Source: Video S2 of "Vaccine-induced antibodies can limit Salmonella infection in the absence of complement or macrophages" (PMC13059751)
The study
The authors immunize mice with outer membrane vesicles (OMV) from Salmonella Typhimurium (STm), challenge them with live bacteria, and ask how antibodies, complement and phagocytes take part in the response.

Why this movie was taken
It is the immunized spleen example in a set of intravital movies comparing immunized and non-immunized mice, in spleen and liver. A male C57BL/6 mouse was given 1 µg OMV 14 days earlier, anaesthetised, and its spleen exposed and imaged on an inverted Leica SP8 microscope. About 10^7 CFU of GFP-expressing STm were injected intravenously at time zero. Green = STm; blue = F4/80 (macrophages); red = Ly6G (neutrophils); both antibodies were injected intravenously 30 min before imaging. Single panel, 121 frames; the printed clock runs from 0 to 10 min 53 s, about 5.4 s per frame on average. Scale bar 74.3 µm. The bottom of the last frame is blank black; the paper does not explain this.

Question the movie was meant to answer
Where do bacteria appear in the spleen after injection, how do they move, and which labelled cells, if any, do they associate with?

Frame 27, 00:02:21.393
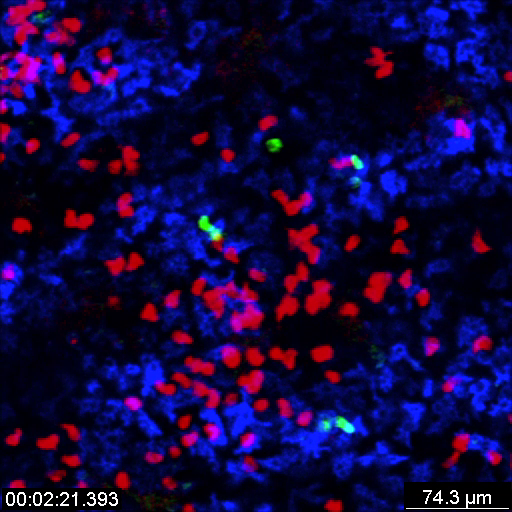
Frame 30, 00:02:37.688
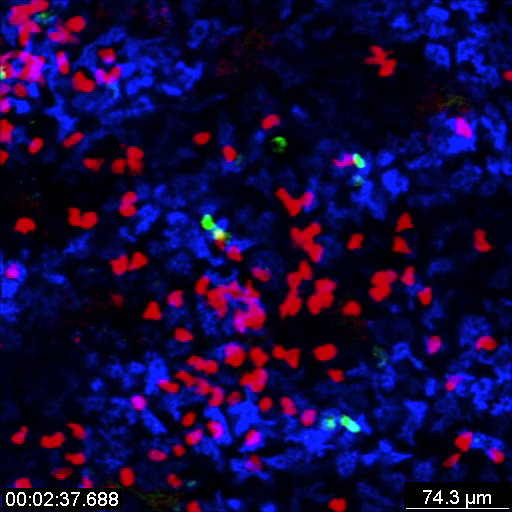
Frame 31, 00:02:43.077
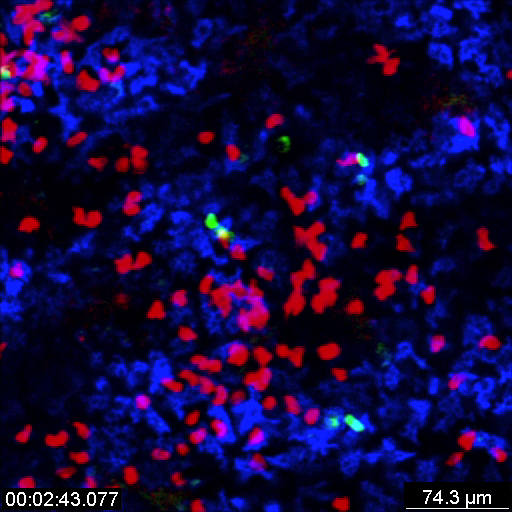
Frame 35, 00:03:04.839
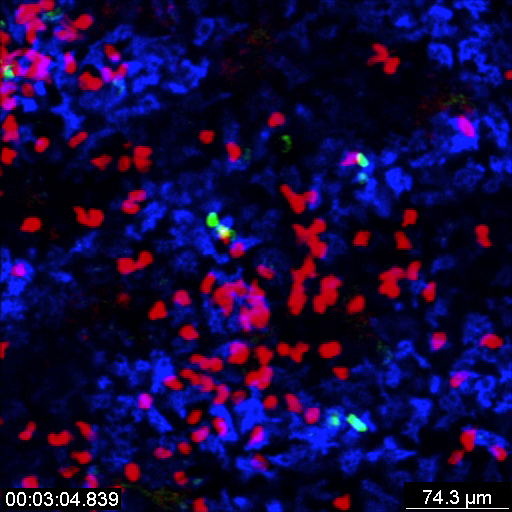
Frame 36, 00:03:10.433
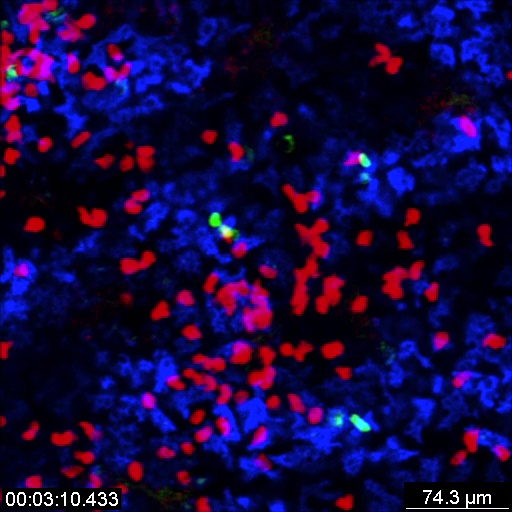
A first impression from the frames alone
Ly6G signal travels along a bacterial deposit and fades without a clear departing neutrophil. Ly6G overlap starts at the lower end, spreads to the middle and upper part by 5:05, cuts into the waist by 6:26, concentrates on the upper mass by 7:48, then declines while GFP area holds. In the sampled frames I cannot clearly see a whole neutrophil leaving the upper mass. The cell may have left in depth. Alternatives include a neutrophil fragment or membrane left on the bacteria, Ly6G being internalised, or the neutrophil passing beneath a macrophage. A neutrophil that contacts retained bacteria and removes none is notable in itself.

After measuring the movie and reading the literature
Two neutrophils crawl over stuck bacteria, one emerges
At one of the stuck clumps of Salmonella in a vaccinated mouse's spleen, two neutrophil-sized cells move along the clump one after the other and one is sliding out the far side at the end, with no measurable loss of bacterial signal; where the other went cannot be told.

What cannot be tested comes first: one colour-merged view, without depth or a cytosolic neutrophil label, cannot prove contact, whole cells or identity. What follows is one event at one deposit.

The first reader saw neutrophil (Ly6G) signal move along a bacterial deposit and fade with no cell seen to leave. Travel and falling overlap are real. The signal is two bodies following the same path, with lobes of 103-190 px against a median of 198 px for isolated neutrophils. They merge at frames 98-105. One body then shifts left, from +2.9 to -5.7 um relative to the upper bacterial mass. From frame 109 to 120 its area on bacteria falls from 97 to 51 px, off bacteria rises from 47 to 119, and the total does not fall. That late decline is movement. The exit is incomplete: about 30% still overlaps.

Against this reading, Ly6G area in the cluster halves, from 317-327 px at frames 69-81 to 140-172 at 107-121. None of 71 isolated cells lost half its area, and only 1 of 10 touching pairs fell to 0.59, at the image edge. So one cell's worth of signal goes missing there. I favour a cell leaving the plane or stacking, but fragmentation or internalisation remains open, as does a newcomer at the left.

Bacterial signal is 410 px at frame 57 and 422 at 121, with a brief intensity dip near 81 that recovers. No large removal is seen; small uptake would be missed.

The event is not general. Five of 10 persistent bacterial tracks in this movie overlap Ly6G by more than 20%, but these include two pieces of this deposit and two top-left tracks that stay high. In other movies the same count gives 0 of 19 (S1), 2 of 22 (S3) and 1 of 16 (S4), and no two-body passage was seen; the S3 cases were not inspected. In S4 one cell's Ly6G shrinks and partly recovers. In S1 a bacterium stays on a neutrophil. Nothing here supports an effect of vaccination.

The paper shows this deposit yellow at 5 min and mostly green at 10 min in Fig 2A without comment, and scores association on the last frame, where overlap here is a quarter of its peak. That is a caution for one deposit, not a challenge to its conclusion, which Fig 1 also supports at 24 h. Motile splenic neutrophils taking up bacteria within minutes are already reported (PMC8089477), so interest is low to modest.

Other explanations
(a) Fragment or membrane left on the bacteria. For: one cell's worth of Ly6G area is lost at the deposit, against 0 of 71 isolated controls. Against: both bodies arrive moving and roughly cell-sized. About 0.05 as main account, about 0.2 for the missing body.
(b) Ly6G internalisation or quenching. For: the same loss, and the S4 fading. Against: field-wide brightness steady, surviving body keeps mean intensity 136-145, S4 partly recovers. About 0.05 as main account, about 0.1 for the missing body.
(c) A different neutrophil enters focus at the left while both others fade. For: patch at 107-109, identities lost. Against: on and off areas trade with no large rise in total. About 0.15.
(d) Passage at another depth without contact. Not excluded, about 0.3, compatible with the best explanation.
(e) GFP bleed-through. Rejected: about 0.2 of green and subtracted.
(f) Projection overlap of two cells explaining the area loss. Not excluded; pair controls rarely do this (1 of 10 below 0.6, at the edge).

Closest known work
Nearest opened: PMC8089477 (passages). Same: splenic neutrophils, imaged live and in slices, move, cluster and take up bacteria within minutes. Differs: heat-inactivated E. coli, no vaccination. What is left as new is only the single-deposit sequence here: two bodies in succession, one emerging, bacterial signal retained.
PMC13059751 (source, opened): same movie, last-frame association only.
PMC11900858 (opened, passages): red pulp macrophages clear pneumococci, neutrophil depletion had no obvious effect; it cites an earlier claim that neutrophils kill macrophage-held bacteria.
PMC9361272 (opened, passages): neutrophil MPO controls microbes held by splenic macrophages, over hours to days.
PMC7660907 (opened, passages): neutrophil-to-macrophage parasite transfer in skin.
PMC5413333 was tried from memory and is not in the open collection, so the most relevant earlier pneumococcus work is unchecked.

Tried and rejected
Bleed-through as the red source. Field-wide Ly6G bleaching. Apparent late GFP loss: a mask artefact, corrected by keeping all pieces (checks versus 40). Tissue-frame late displacement: registration too poor. A first separation test failed because it dropped the lower piece; a check shows two pieces from frame 77 to 120 but one again at 121 at the same threshold, so I do not claim that a cell cut the deposit. Naming which body emerges: not resolvable.

